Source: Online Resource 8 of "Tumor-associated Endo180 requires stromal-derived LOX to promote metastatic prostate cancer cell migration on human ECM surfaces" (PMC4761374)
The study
The authors film human metastatic prostate cancer cell lines (PC3, VCaP, DU145) on tissue culture plastic, rat-tail type I collagen, and matrices laid down by human fibroblasts or bone osteoblasts, and test what the collagen receptor Endo180 and the collagen-crosslinking enzyme LOX do in their migration.

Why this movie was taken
It is one of twelve comparing each cell line on each surface. By its caption it shows unmodified VCaP cells (from a vertebral metastasis), sparsely seeded on matrix made by HCA2 dermal fibroblasts over 10 days, from which the fibroblasts were then removed. Single panel, greyscale transmitted light, no fluorescent marker mentioned; 5% CO2, 37 °C. The caption gives 2 frames/h for 24 h, but this file has only 22 frames, so the true interval or duration is unsure. No clock or scale bar is visible in the frames seen.

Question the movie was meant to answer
What shapes do the cells take on this matrix, do they move in groups or singly, and how do they move over time?

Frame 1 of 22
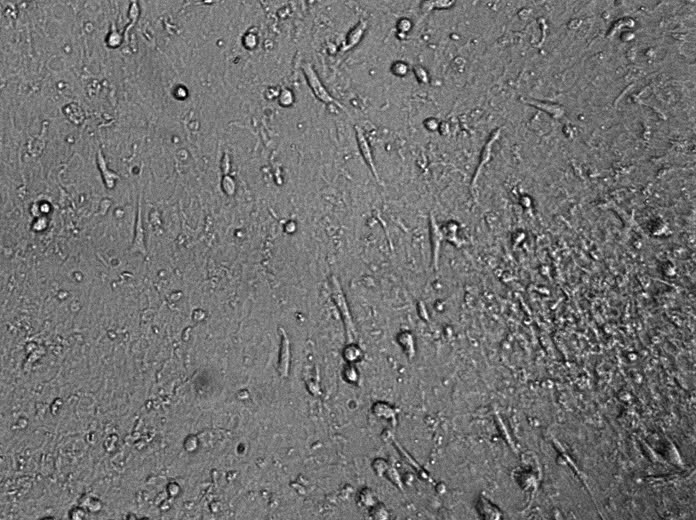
Prostate cancer cells from a vertebral metastasis have been sparsely seeded on a meshwork that dermal fibroblasts secreted before being removed. Such matrices are generally rich in fibronectin and fibrillar collagen; LOX crosslinks the collagen, and Endo180 on the cell surface binds it. Cells grip these fibrils through integrins, and actomyosin pulls on the adhesions, so fibril direction can guide both cell shape and movement. The movie asks whether VCaP cells, which on plastic usually grow as compact, slow-moving epithelial-like clusters, become elongated and travel alone here.

The population is already mixed. Many cells are narrow, two-ended spindles lying apart from neighbours, and in the central region most share roughly one long axis, as expected if they are following aligned fibrils, though single fibrils are not resolved. Others are rounded and refractile, alone or in pairs, including two touching at the end of a long spindle; they may be loosely attached, still spreading, dividing or dying. There are no large epithelial islands. The matrix is uneven, with a dense granular patch on one side that probably combines thicker matrix and fibroblast remnants. Without a marker, a few spindles could be leftover fibroblasts, and one frame cannot show which cells migrate.

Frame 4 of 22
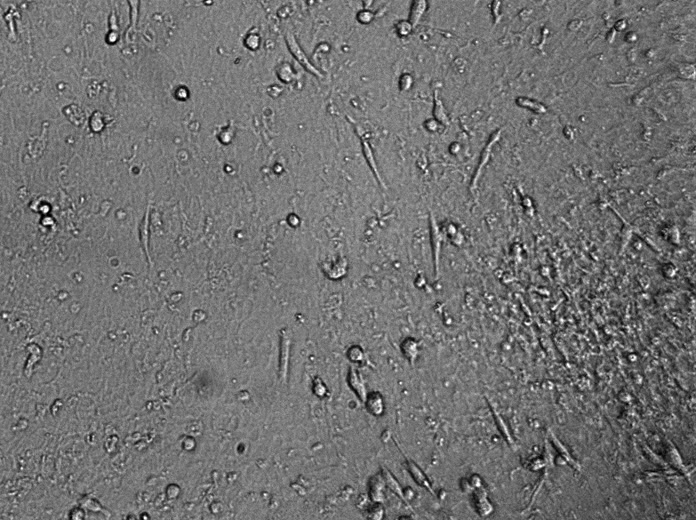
The cancer cells are mostly moving singly, and they switch between elongated and compact shapes as they go. The long spindle that touched a rounded pair held its shape for two intervals. Over the last one it was replaced by a rough, compact cell near its far end, most likely the same cell after releasing its lower adhesions and contracting. The rounded pair has also parted: its lower member stretched out and now touches a third cell that moved in, so contacts look brief rather than epithelial-like.

Further up, a spindle advanced along its own axis, drew out a long thin tail, then shortened. This fits mesenchymal-type movement, in which the front pulls forward and actomyosin retracts a tail that stays stuck until its integrin adhesions yield.

Not all cells migrate: several spindles barely shifted, perhaps because both ends grip the matrix. Some compact cells are therefore probably migrating cells between elongated phases, whereas the unchanging refractile ones may be dead or poorly attached.

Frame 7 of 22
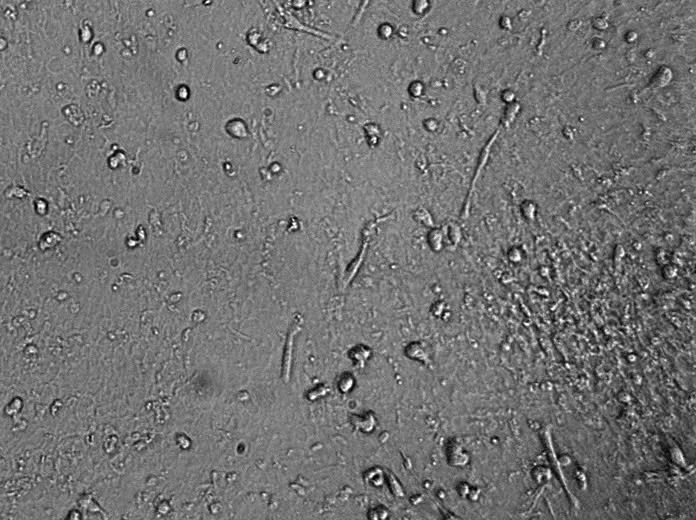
The cancer cells are cycling between stretched and compact states, and over this interval retraction outweighs extension. Three spindles that had held their shape, one far to the side and two central, shortened within a single step into compact cells close by, probably as actomyosin tension overcame their end adhesions. The earlier idea that such spindles were firmly held at both ends now applies only briefly to most of them, though one below the centre has stayed put throughout.

The reverse also happens: the rough compact cell left by the earlier collapse put out a protrusion, then became a spindle again, so it was not dying. Another spindle nearly doubled in length, with a bulky upper end that is either its own body or a neighbour overlapping it.

The touching trio below the centre separated into compact cells, supporting brief contacts. Division could explain some rounding, but no clear daughter pairs follow. The collapses share the step between frames 5 and 6, which probably spans more time than its neighbours, so they need not have been truly simultaneous and a common trigger is not needed.

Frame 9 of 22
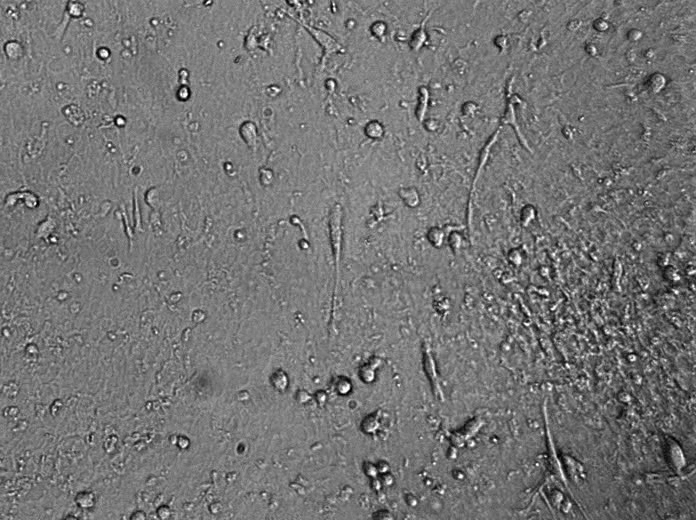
The cancer cells now extend more than they retract, and one changes direction by branching. The central spindle first grew a second arm at an angle to its old axis, briefly forming a Y. It then withdrew the old arm, leaving a spindle along the new axis with its body at one end and a long thin tail. The old arm had ended on a small star-shaped strand that was there before the arm reached it and stayed behind afterwards, so the cell probably used an existing foothold and let it go. Probably two actin-driven fronts competed, and the one with firmer integrin grip won while actomyosin pulled the loser in; two crossing cells are a weaker alternative.

A compact cell nearer the granular patch sent out protrusions from opposite ends, then became a spindle, further evidence that compact cells can be a resting or searching stage. A rounded cell higher up also elongated.

The long spindle pushed its lower end toward the touching pair as its bulky upper end opened into a fork; a second, spreading cell there remains possible. The spindle below the centre that had stayed put is now gone, with a compact cell near its lower end, so its hold was temporary too.

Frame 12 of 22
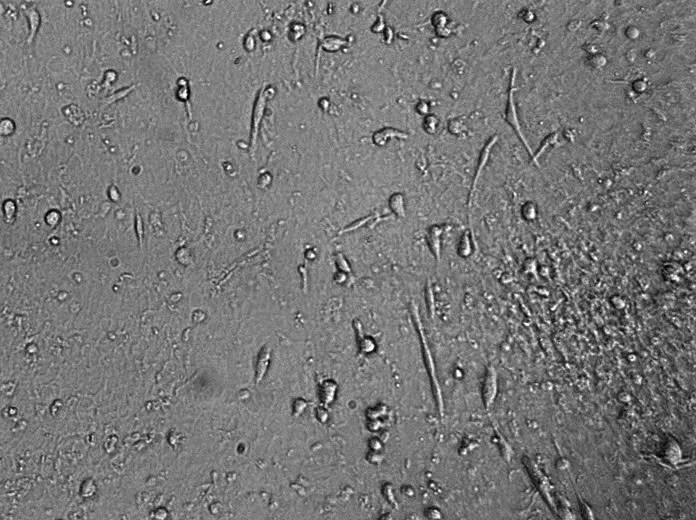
The cancer cells keep cycling between shapes, and elongation runs at different speeds in different cells. The spindle that had formed from a compact cell near the granular patch roughly doubled its length over three steps, extending at both ends but mostly the upper one, which briefly widened into a fan, probably an actin-rich lamella. The central long-tailed spindle did the opposite: it held, shortened while leaving a rough piece near its tail tip, then was replaced by a compact cell nearby, probably as actomyosin pulled in the rear.

The forked structure has come apart into two spindles, so it was two cells. The lower one was still nearly twice its frame-5 length just after they parted, so its earlier extension was largely real; it then shortened, leaving a faint thread toward its lower neighbour.

Compact cells keep re-entering the cycle: one left of centre became a spindle within a step, and a ragged cell on the star-shaped strand stretched obliquely to touch a neighbour. Such oblique spindles suggest the matrix biases direction without fixing it. Small clumps persist lower down, but no cohesive moving sheet forms.

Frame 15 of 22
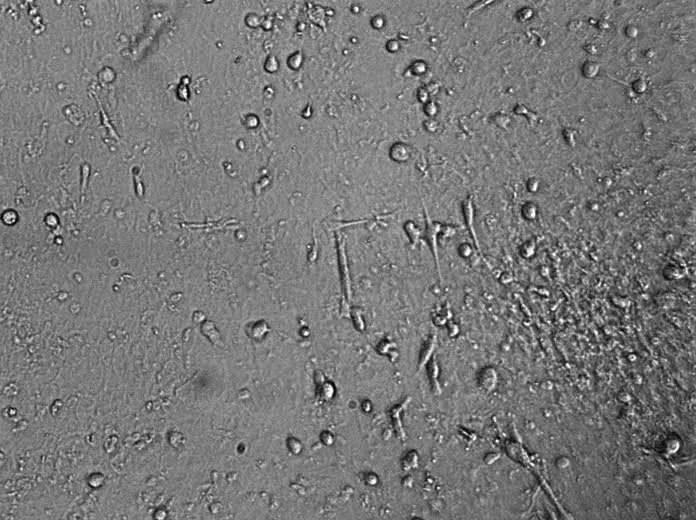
The cancer cells are dispersing further as single migrating cells, and one now shows the order of a migration step. The spindle above the rounded cell near the granular patch first lengthened downward past that cell, then its bulky upper end followed over successive steps while the lower tip advanced little. That fits a leading process gripping the matrix before actomyosin draws the body after it.

The compact cell left where the central long-tailed spindle had collapsed lengthened gradually into a long, straight spindle again, completing a spindle–compact–spindle cycle. It met a neighbour at nearly a right angle, so one shared fibril direction cannot explain every axis. By contrast, the long spindle below the centre held for one step, then gave way to a compact oval cell, which probably re-elongated a step later beside another spindle.

The lower clump loosened and broke into separate cells, so its contacts were weak or temporary. A refractile pair at the far side stays put, so motility remains uneven.

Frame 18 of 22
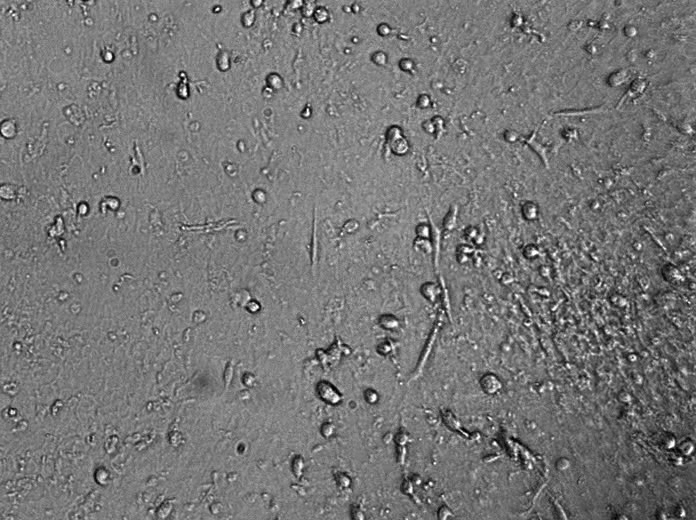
The cancer cells still move singly, but three spindles right of centre now touch end to end. The middle and lower ones met first, the lower lengthening over successive steps, and the upper one joined last. This tempers my dispersal reading, though they may simply share a fibril track rather than adhere strongly. The lower one's former companion slid away downward, shortened, then stretched obliquely, so direction can change after a compact phase.

The long spindle left of centre held for one step, shifted downward trailing a thin tail, then became a ragged cell with several protrusions. Contraction therefore followed forward movement, probably as actomyosin pulled in the released rear.

Other cells collapsed within one step: the spindle above the rounded cell shortened beside it, later leaving several compact lobes; division or blebbing is possible. The large forked cell lower down also collapsed, leaving ragged material and a strand along its former axis; its identity remains uncertain.

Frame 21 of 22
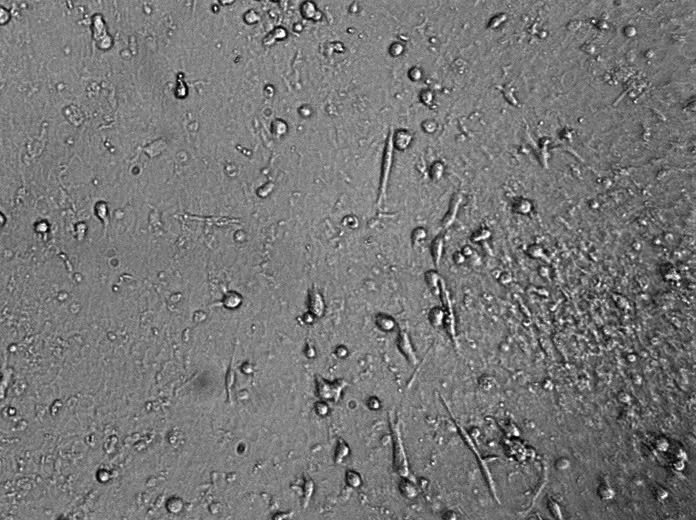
The cancer cells re-extend from compact states, still mostly as individuals. The lower member of one touching pair near the top stretched downward, lengthening most in the last step into a long spindle beside its still-rounded partner; its tip reaches the old star-shaped strand. The chain's departed companion, last seen stretched obliquely by the ragged material, also drew out progressively into a long oblique spindle. It probably came from the chain rather than from the collapsed cluster, whose own survival stays unclear.

The chain lost its lowest cell and gained one above. The lowest narrowed toward its lower end, then its body drew up against the middle cell, leaving a thin strand, probably a retraction fibre still gripping the matrix. A further spindle meanwhile touched the upper member from above. These rearrangements suit a shared track, but because the retracting cell gathered at its neighbour, adhesion between them is not excluded.

The thin spindle left of centre shortened over successive steps while moving downward, so retraction need not be abrupt and can accompany travel. Below it, the ragged cell and an oval neighbour briefly formed a stack of compact lobes, which soon came apart.

The lobes above the patch separated, one elongating, which weakens blebbing as the sole explanation. Conversely, the rounded cell beside the patch flattened into a faint granular remnant, suggesting death, though extreme spreading is possible.

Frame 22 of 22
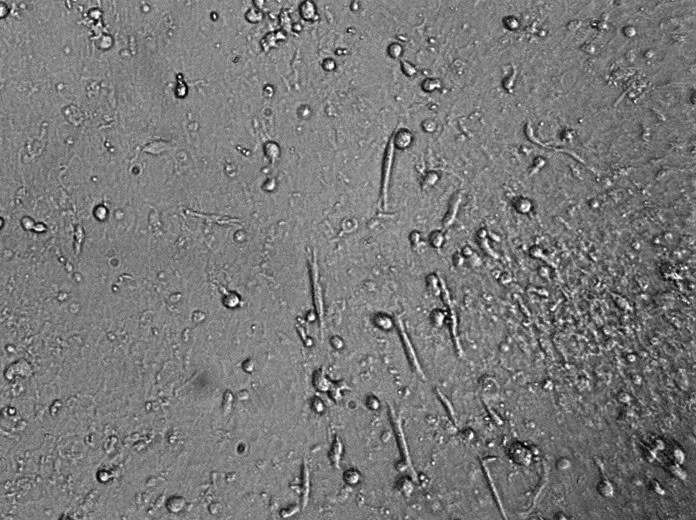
The cancer cells end the movie still changing shape individually, and this step shows elongation can be fast. The thin spindle that had shortened while moving downward, compact a step ago beside a small round cell, was replaced within one interval by a spindle about three times longer. It probably completed a cycle of spindle, compact form and spindle again. Its squat neighbour lower down also drew out into a thin, straight spindle. Actin-driven extension along gripped fibrils probably drives both.

Shortening continues alongside: the upper cell of the former chain rounded up against the spindle above it, probably by actomyosin contraction, while the middle one stayed long. The long oblique spindle gave way to two shorter ones in line, with a gap between. It was probably two overlapping cells, although breakage or separate retraction and re-extension could look similar.

Overall, these cells mostly move singly, alternating between spindle and compact forms, with brief contacts. Matrix alignment probably biases their axes, but without a comparison or perturbation, this movie cannot assign that behaviour to the matrix, LOX or Endo180.

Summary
VCaP cells probably grip fibrils left by fibroblasts through integrins, extend actin-driven processes, and use actomyosin to pull in the body and rear. Frame 1 already showed isolated spindles among rounded cells. Several spindles gave way to compact cells by frame 7, while by frame 9 one cell had branched and turned. Extension took several steps in some cells (frames 9–12, 12–15) and a single step in others (frames 9–10, 21–22). By frame 15, one spindle had extended first and brought its body forward afterwards, and a lower clump had separated. Three spindles formed an end-to-end chain by frame 18; by frame 21 its lowest cell had drawn back to the middle one and another spindle had joined above. Two cells can be followed, with fair confidence, from spindle to compact form and back (frames 9–15 and 18–22).

The frames are probably unevenly spaced. Cells change least over the first two steps and most on every third step from frames 5–6 onward, and three of four sister movies checked share this pattern. It fits the captioned 24 h record thinned to 22 frames, with steps of about 0.5 h at first, then 1 h or 1.5 h. Frames 7, 12, 18 and 22 would then fall near 5.5, 11.5, 18.5 and 23 h. Large changes between frames leave some cell identities uncertain.

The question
The movie answers this partly. Shape is clearest: cells are narrow spindles or compact and rounded, with occasional forked or ragged forms (frames 1, 7, 12, 18, 22). They move mostly singly. Pairs, loose clumps and one chain form, but no cohesive sheet does (frames 15, 18, 21). Movement looks mesenchymal, with extension, body advance and rear retraction (frames 4, 15, 18), uneven between cells and able to change direction (frame 9). Spindles tend to share an axis, which suggests matrix guidance, though fibrils are not resolved. The sister movie of these cells on plastic shows mainly rounded pairs and flat islands with few spindles, so the matrix probably favours the spindle form; one movie per surface is a weak test. Elsewhere, Endo180 on endosomes activates Rho–ROCK contraction that retracts cell tails (PMC9033714); nothing here reports it. Speed and persistence cannot be measured reliably without a scale or certain interval. Leftover fibroblasts remain possible.

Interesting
1. Spindles became scarcer between frames 1 and 7, several collapsing between frames 5 and 6, then recovered. That step is probably one of the longer ones, so unrelated collapses may simply have accumulated; a shared contractile response is possible but not needed. Confidence in a shared cause is very low. Evenly timed imaging of labelled actin, with and without ROCK inhibition, would test it.

2. Rounded cells repeatedly sit against spindles (frame 1, several at frame 22). They could be daughters re-spreading unequally, or weakly attached cells adhering to spread ones. The contacts are clear; their cause is uncertain. A histone reporter would show division, and mixing two differently labelled VCaP populations would show whether partners are sisters.

3. A small star-shaped strand stays in one place from frame 3 to the end, and several cells end on it in turn (frames 6–8, 12–15, 21–22). Chain cells also met end to end, and one left a thin strand when it drew back (frames 18–21). Cells may reuse matrix or leftover membrane as footholds. Confidence is moderate for repeated contact, low for a guiding role. Labelled collagen, fibronectin and membrane would reveal what the strands are; E-cadherin blocking would test whether chain cells adhere.

